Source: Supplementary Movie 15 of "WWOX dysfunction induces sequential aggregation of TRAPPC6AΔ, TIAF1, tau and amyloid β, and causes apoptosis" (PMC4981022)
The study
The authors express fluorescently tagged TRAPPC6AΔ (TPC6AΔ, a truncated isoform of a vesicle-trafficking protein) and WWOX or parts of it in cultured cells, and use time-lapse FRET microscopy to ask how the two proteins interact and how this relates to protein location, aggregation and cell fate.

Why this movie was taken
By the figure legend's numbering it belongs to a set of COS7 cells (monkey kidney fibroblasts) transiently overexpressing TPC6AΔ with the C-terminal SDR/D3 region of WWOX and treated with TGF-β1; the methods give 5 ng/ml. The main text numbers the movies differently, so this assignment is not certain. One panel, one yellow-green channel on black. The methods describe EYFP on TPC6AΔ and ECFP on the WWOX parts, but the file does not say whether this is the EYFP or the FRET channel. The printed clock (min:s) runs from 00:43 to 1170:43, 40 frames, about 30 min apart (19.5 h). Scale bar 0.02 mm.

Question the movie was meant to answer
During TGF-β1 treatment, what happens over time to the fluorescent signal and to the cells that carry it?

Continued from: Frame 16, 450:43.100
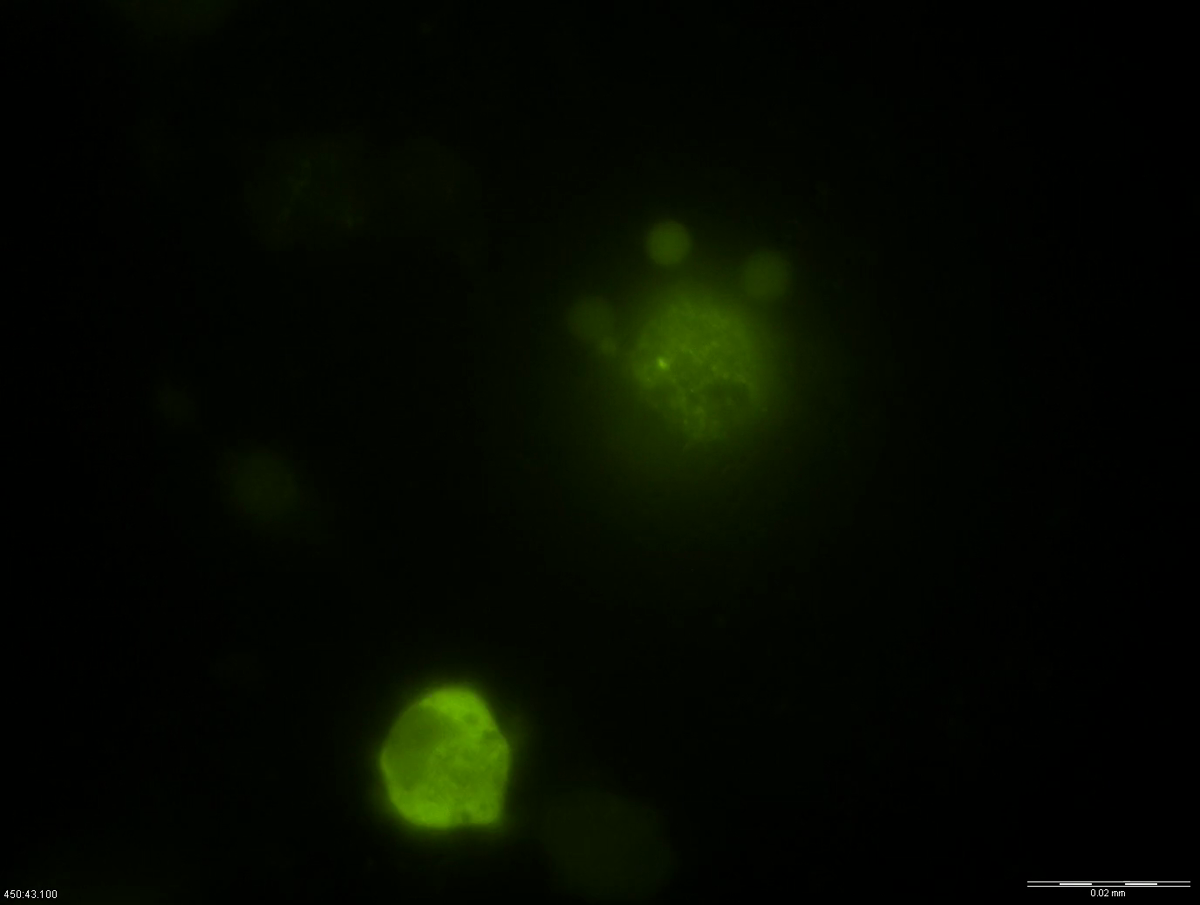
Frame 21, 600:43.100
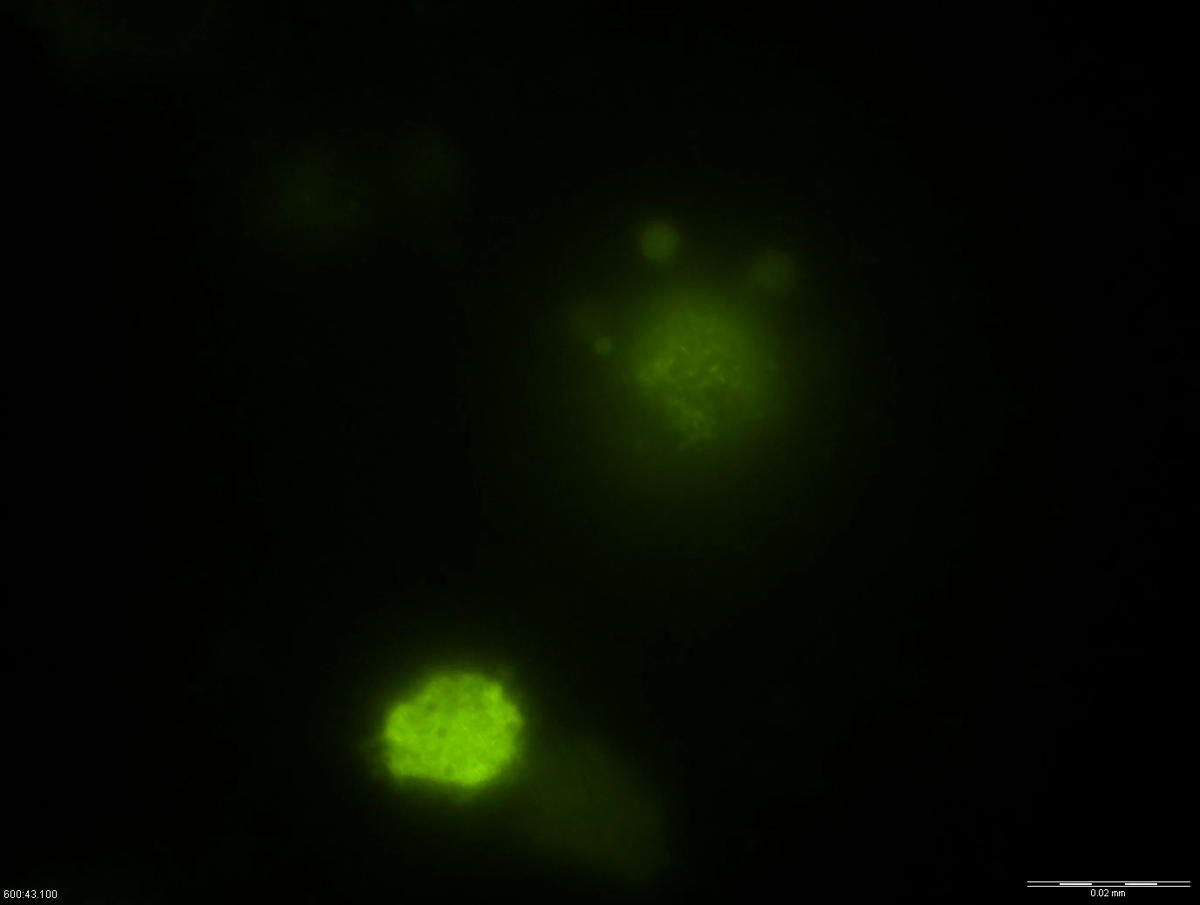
The lower neighbour is still alive in the mechanical sense: it repeatedly changes which parts of its edge are anchored, then contracts. It goes from oval at 480 min to blunt-cornered at 510, three-cornered at 540 and differently angled at 570, probably as cortical tension pulls against changing adhesions. By 600 min it is a ragged body about 17 by 14 µm with short fine projections, probably retraction fibres or filopodia, though small early blebs are possible.

Its summed signal rises by roughly a fifth over these two and a half hours while the remnant does not brighten, so tagged protein is probably still accumulating; its smaller outline at 600 min adds a packing effect. The dimmer nuclear area shifts with the cell shape and is then lost, probably hidden by overlying cytoplasm. Small dark vacuole-like spots become more numerous, hinting at stress, but no large aggregates persist.

The faint rounded cell stretches out, brightens somewhat and closes the gap, lying against the lower neighbour's flank by 570-600 min.

The central remnant stays inert. Its lobes fade, one nearly completely, through slow leakage, bleaching or defocus, which probably also hides its punctum.

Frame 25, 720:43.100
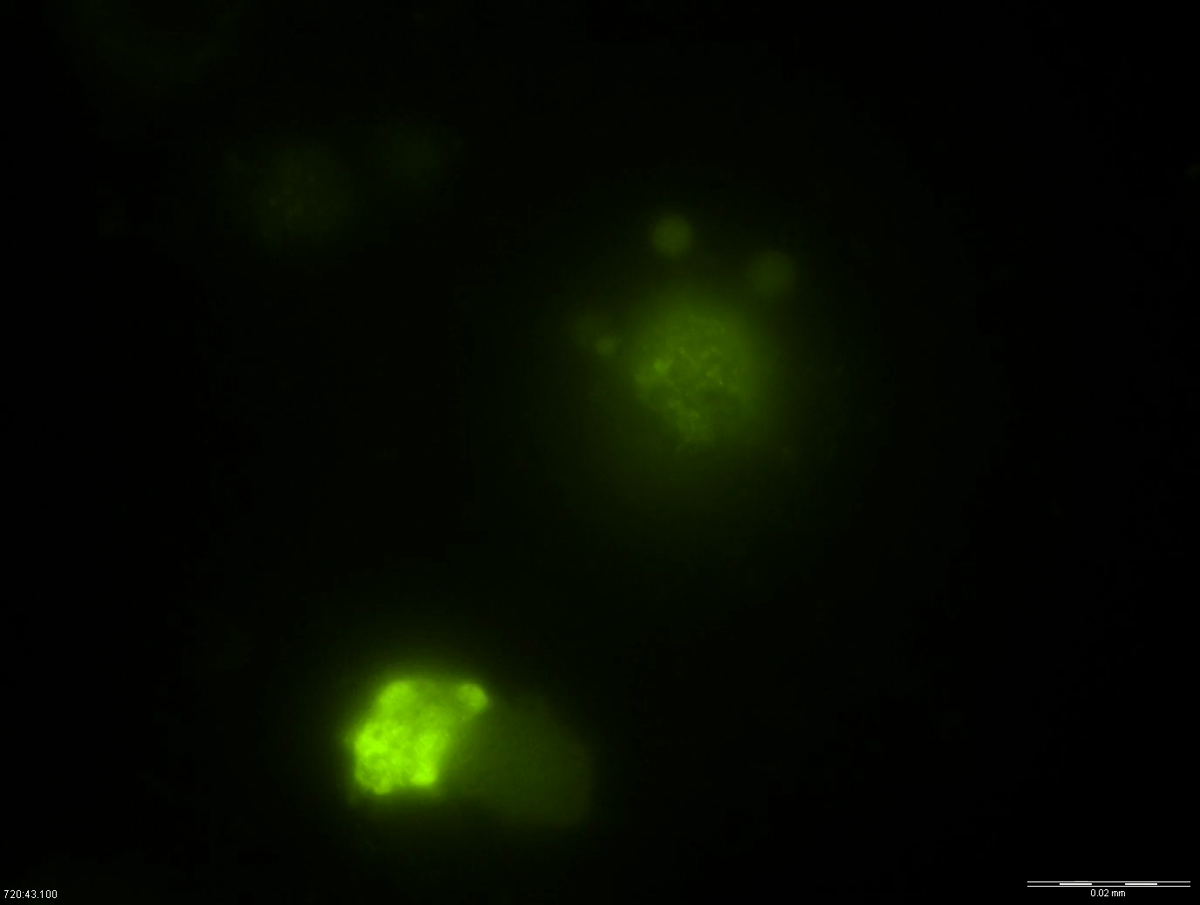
The lower neighbour stays alive and contractile, now working its cortex unevenly. It narrows toward one anchored corner by 630 min and develops a hollow flank by 660. By 690 it stretches to about 19 by 13 µm with a blunt lobe at its upper end, and by 720 it has shortened again, leaving a round knob about 4 µm wide at a corner. The knob, filled with tagged protein, could be a bleb or a contracted protrusion; with only one, it does not establish dying.

The hollow flank faces the weakly expressing cell, which now presses against it, moves with it and becomes more compact. The two stood apart until about 540 min, so this is contact between neighbours, with the dimmer cell probably indenting the brighter one. The signal grows patchier, with dark spots between brighter cytoplasm, as expected from uneven thickness and vacuoles, without distinct large aggregates.

The central remnant remains inert. Its punctum and faintest lobe reappear, so focus explains at least part of their earlier fading.

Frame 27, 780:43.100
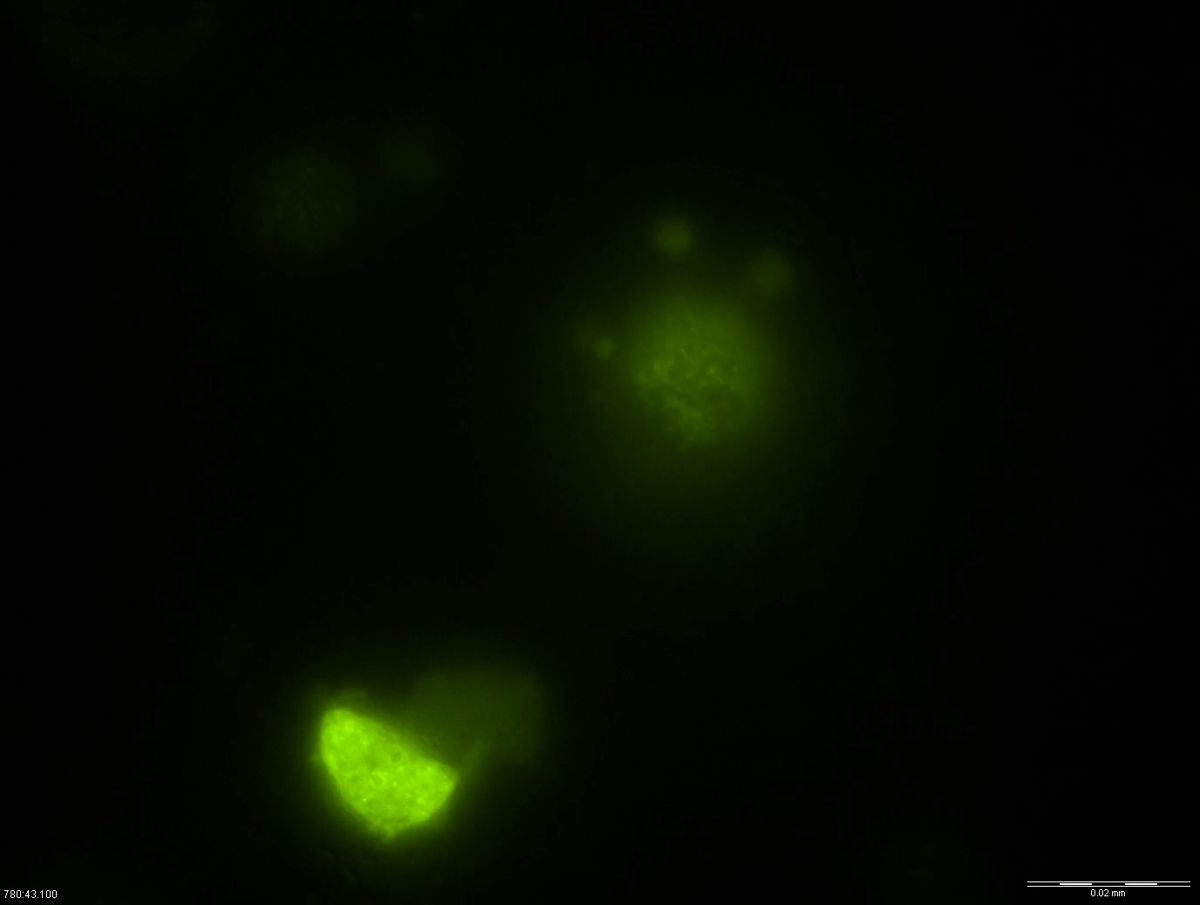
The lower neighbour stays alive and motile, and now moves as an adhering pair with the weakly expressing cell beside it. It draws into a half-moon by 750 min, then lengthens by 780 min to roughly 19 by 12 µm. The dimmer cell swings around its flank by very roughly 45° while both keep a nearly straight shared face. A sharp step in tagged protein across that face shows that the two cytoplasms do not mix. Probably the cell-cell contact holds while weak substrate anchors are exchanged. Thin processes at the ends of the contact, one at each time, may be retraction fibres or protrusions along the dimmer cell.

The knob becomes a lump in the body at 750 min and is gone by 780, so it was reversible and not a sign of committed death. The protein looks more even, with small dark, vacuole-like spots but no large aggregates; flattening or focus could explain this.

The central remnant remains inert, its punctum and lobes again less distinct.

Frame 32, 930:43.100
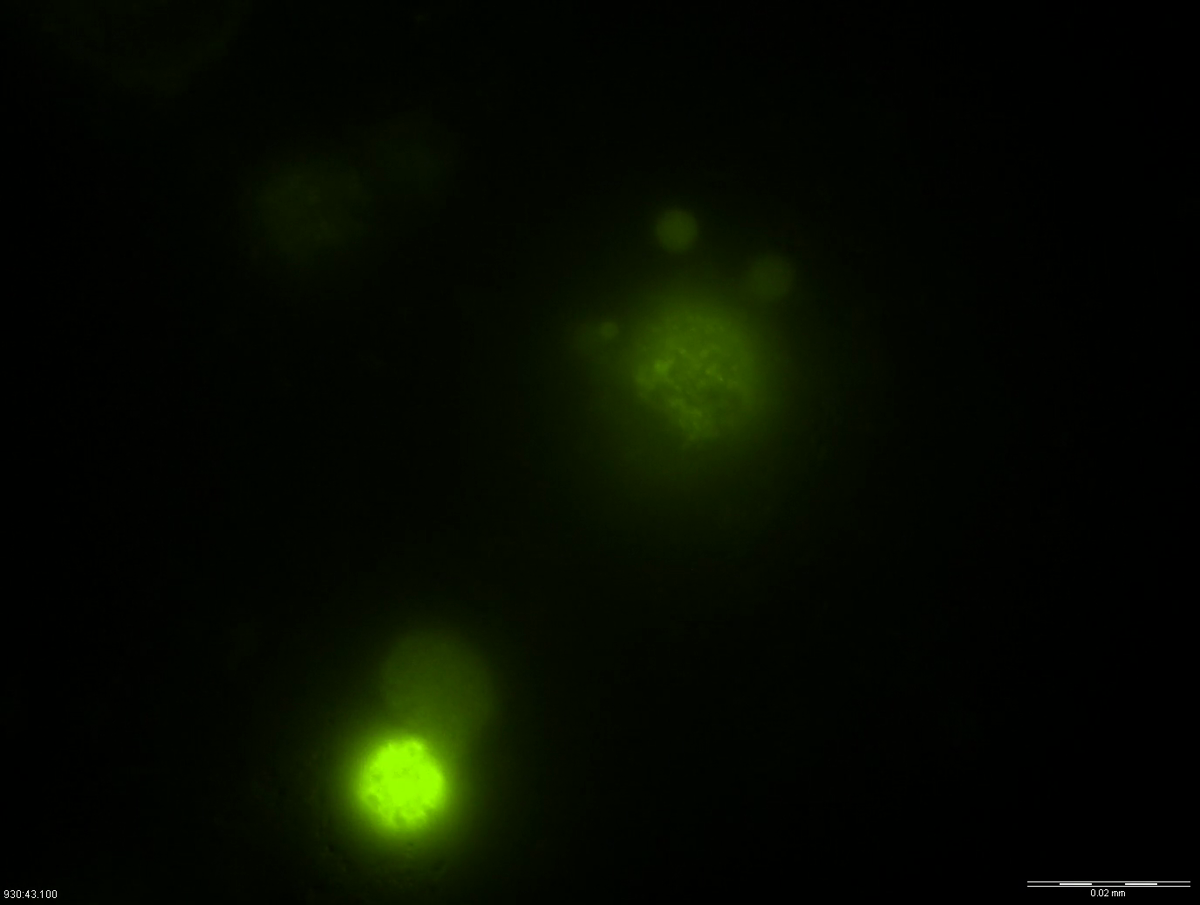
The lower neighbour condenses into its smallest form yet, and this may be an early step toward death. It shortens by 810 min, stretches to an oval of about 16 by 12 µm at 840, rounds by 870 and settles near 12 µm across by 900, then barely changes. It was 13 by 16 µm when it was a smooth body at 270 min, so rounding alone does not easily explain this size; water and ion loss, as in apoptotic shrinkage, may add to cortical contraction. No blebs or leakage are visible, so death is not shown.

Its brightness peaks as it shrinks, but its summed signal has stopped rising since about 780 min, so the same protein is now being concentrated rather than added to. The brightest areas are clipped, so a small further rise could be missed. The coarser patches are probably cytoplasm crowded around vacuole-like spots; aggregation cannot be excluded.

The weakly expressing cell keeps swinging around it and rounds into a smooth body, while the contact between them narrows, as both cells pull in their edges.

The central remnant stays inert.

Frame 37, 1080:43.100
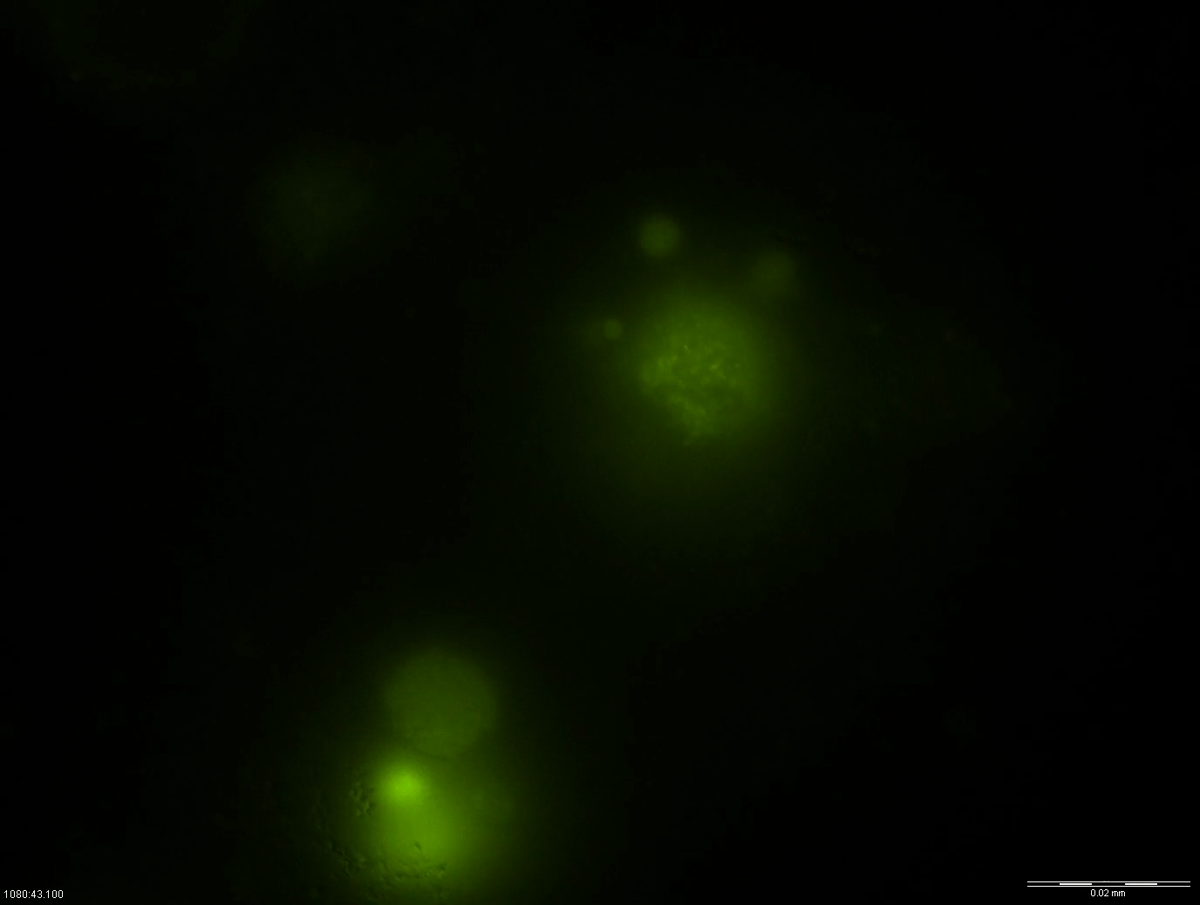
The lower neighbour now probably dies, about 12 to 13 hours after the central cell blebbed. It first becomes briefly knobbly, with a lump on its outer side at 960 min and a small bump toward the dimmer cell at 990, then breaks its compact form abruptly by 1020 min into a bright cluster and broader, dimmer lobes. By 1050 min the cluster is a dense spot about 4 µm wide, which fades and blurs by 1080. This resembles apoptotic blebbing and fragmentation. In the transmitted-light recording of the field the cell becomes a lumpy but still refractile mass, unlike the flat ghost left by the central cell, which argues against simple lysis, although no caspase marker is present.

The peak brightness falls steeply, but most of the signal is still there as a spread, blurred haze: the summed loss is about a third at most. Defocus and redistribution therefore explain much of the dimming, with some leakage possible; the central remnant barely changes, so bleaching is unlikely. The spot could be condensed cytoplasm or aggregated TPC6AΔ, but it appears during the collapse, giving no evidence that aggregation came first.

The weakly expressing cell rounds into a smooth, sharply bounded sphere about 13-14 µm wide and keeps its signal, so it does not share this collapse.

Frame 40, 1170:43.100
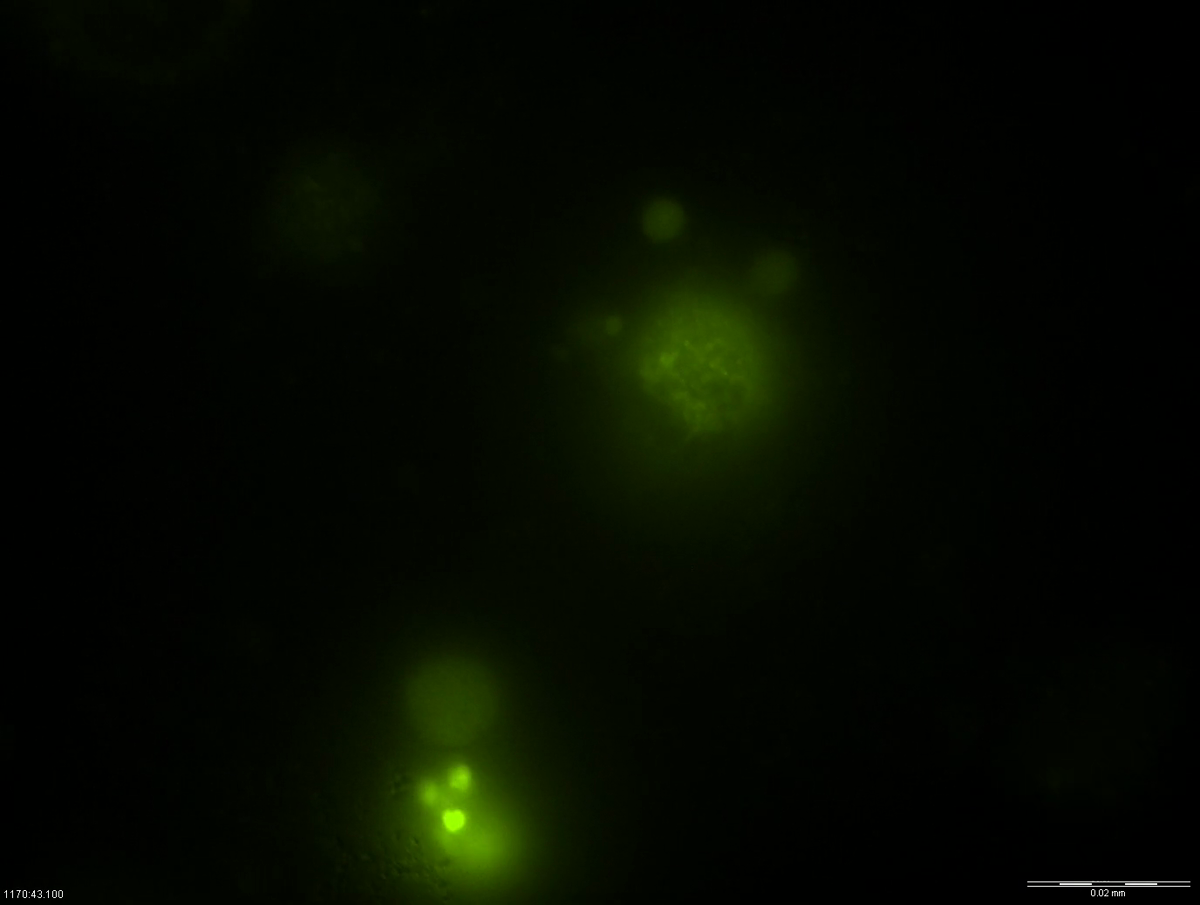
The lower neighbour's remains continue to break up into compact, protein-rich bodies, as expected in late apoptosis, though the movie has no marker to prove that route. A dense spot with a dimmer companion is sharp at 1110 min; by 1140 a folded bright mass lies beside smaller spots, and by 1170 there are three bodies about 2-3 µm wide next to a blurred mass. They are probably membrane-bound fragments or condensed cytoplasm, but aggregated TPC6AΔ cannot be excluded. As the material regains focus its signal partly returns, so the cell has kept most of its tagged protein through the break-up.

The weakly expressing cell shrinks by roughly a tenth in width and fades slightly, but stays a smooth, unbroken sphere, so it is rounded and perhaps stressed, not visibly dead. The central remnant stays inert.

Overall, both followed cells contract, round and probably die, 12-13 hours apart, with no visible aggregation burst beforehand. Without an untreated control here, TGF-β1 cannot be assigned as the cause.

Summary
COS7 cells overexpressing TPC6AΔ, probably with WWOX's SDR/D3 region, were exposed to TGF-β1. An adherent cell holds its shape by balancing actomyosin tension against substrate anchors. The central cell lost that balance within 60 min, going from about 75 µm tip to tip to a body of about 21 by 24 µm, probably by contraction and loss of adhesion; its summed signal barely changed, so it brightened by packing. It blebbed by 240-270 min and lost about half of its brightness by 300 min, probably through a ruptured membrane. A punctate meshwork and separate spheres then stayed nearly inert to 1170 min.

The lower neighbour also rounded early but lasted much longer. It reshaped its cortex repeatedly from 300 to 780 min while its summed signal rose about fivefold overall from 60 min, condensed to about 12 µm across by 900 min, and broke up by 1020 min into compact bright bodies. A weakly expressing cell, in view beside it from the start, rounded later, pressed against it from about 570-600 min and ended as an intact dim sphere. In both followed cells the diffuse signal dominated until collapse, with few puncta.

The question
The movie answers this partly. Both followed cells contract (00:43 to 90:43) and then probably die, one at about 240-300 min and the other at about 1020 min. Signal brightens as cells compact, then falls by about half in the central cell (300:43; remnant at 450:43) and is gathered into dense bodies in the neighbour (1170:43). No burst of aggregation is visible before either collapse.

This is most likely the uncorrected FRET channel. In the neighbour, up to 450 min, its brightness matches a fixed mixture of the two tags seen in the companion recordings, so a change in TPC6AΔ-WWOX binding is neither needed nor shown; later the ECFP display saturates. Without an untreated control, and with two cells followed to death, TGF-β1 cannot be named as the cause. The transmitted-light recording weakens a cause confined to highly expressing cells: weakly labelled cells elsewhere in the field also retract within hours, as particles gather in the medium.

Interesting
First, the two cells leave different remains: a flat, leaky ghost and compact, refractile bright bodies. They may have died by different routes, lysis (perhaps after apoptosis) versus apoptotic fragmentation. Sure of the difference, unsure of the cause. Test with caspase-3/7 and propidium iodide reporters, scoring many cells against initial expression.

Second, the neighbour gains about five times its signal between 60 and 780 min although it does not thicken by anything like that, and EYFP-TPC6AΔ rises faster than the ECFP partner until the ECFP display saturates. It accumulates TPC6AΔ, by continued synthesis or slower degradation, before it dies. Sure of the rise, unsure of its source or whether it contributes to death. Test with cycloheximide and proteasome inhibitors, and by relating dose to time of death.

Third, the central ghost keeps a fine meshwork for over 14 hours after its diffuse protein goes, and its raw FRET-channel signal is about a third above what the tag mixture in the living neighbour predicts. Some protein may be bound, perhaps in complexes, to ER-Golgi membranes, cytoskeleton or aggregates; autofluorescence of dead material is an alternative. Fairly sure of retention, unsure of the excess. Test by acceptor bleaching, organelle markers, an aggregate dye and a tag-only control.

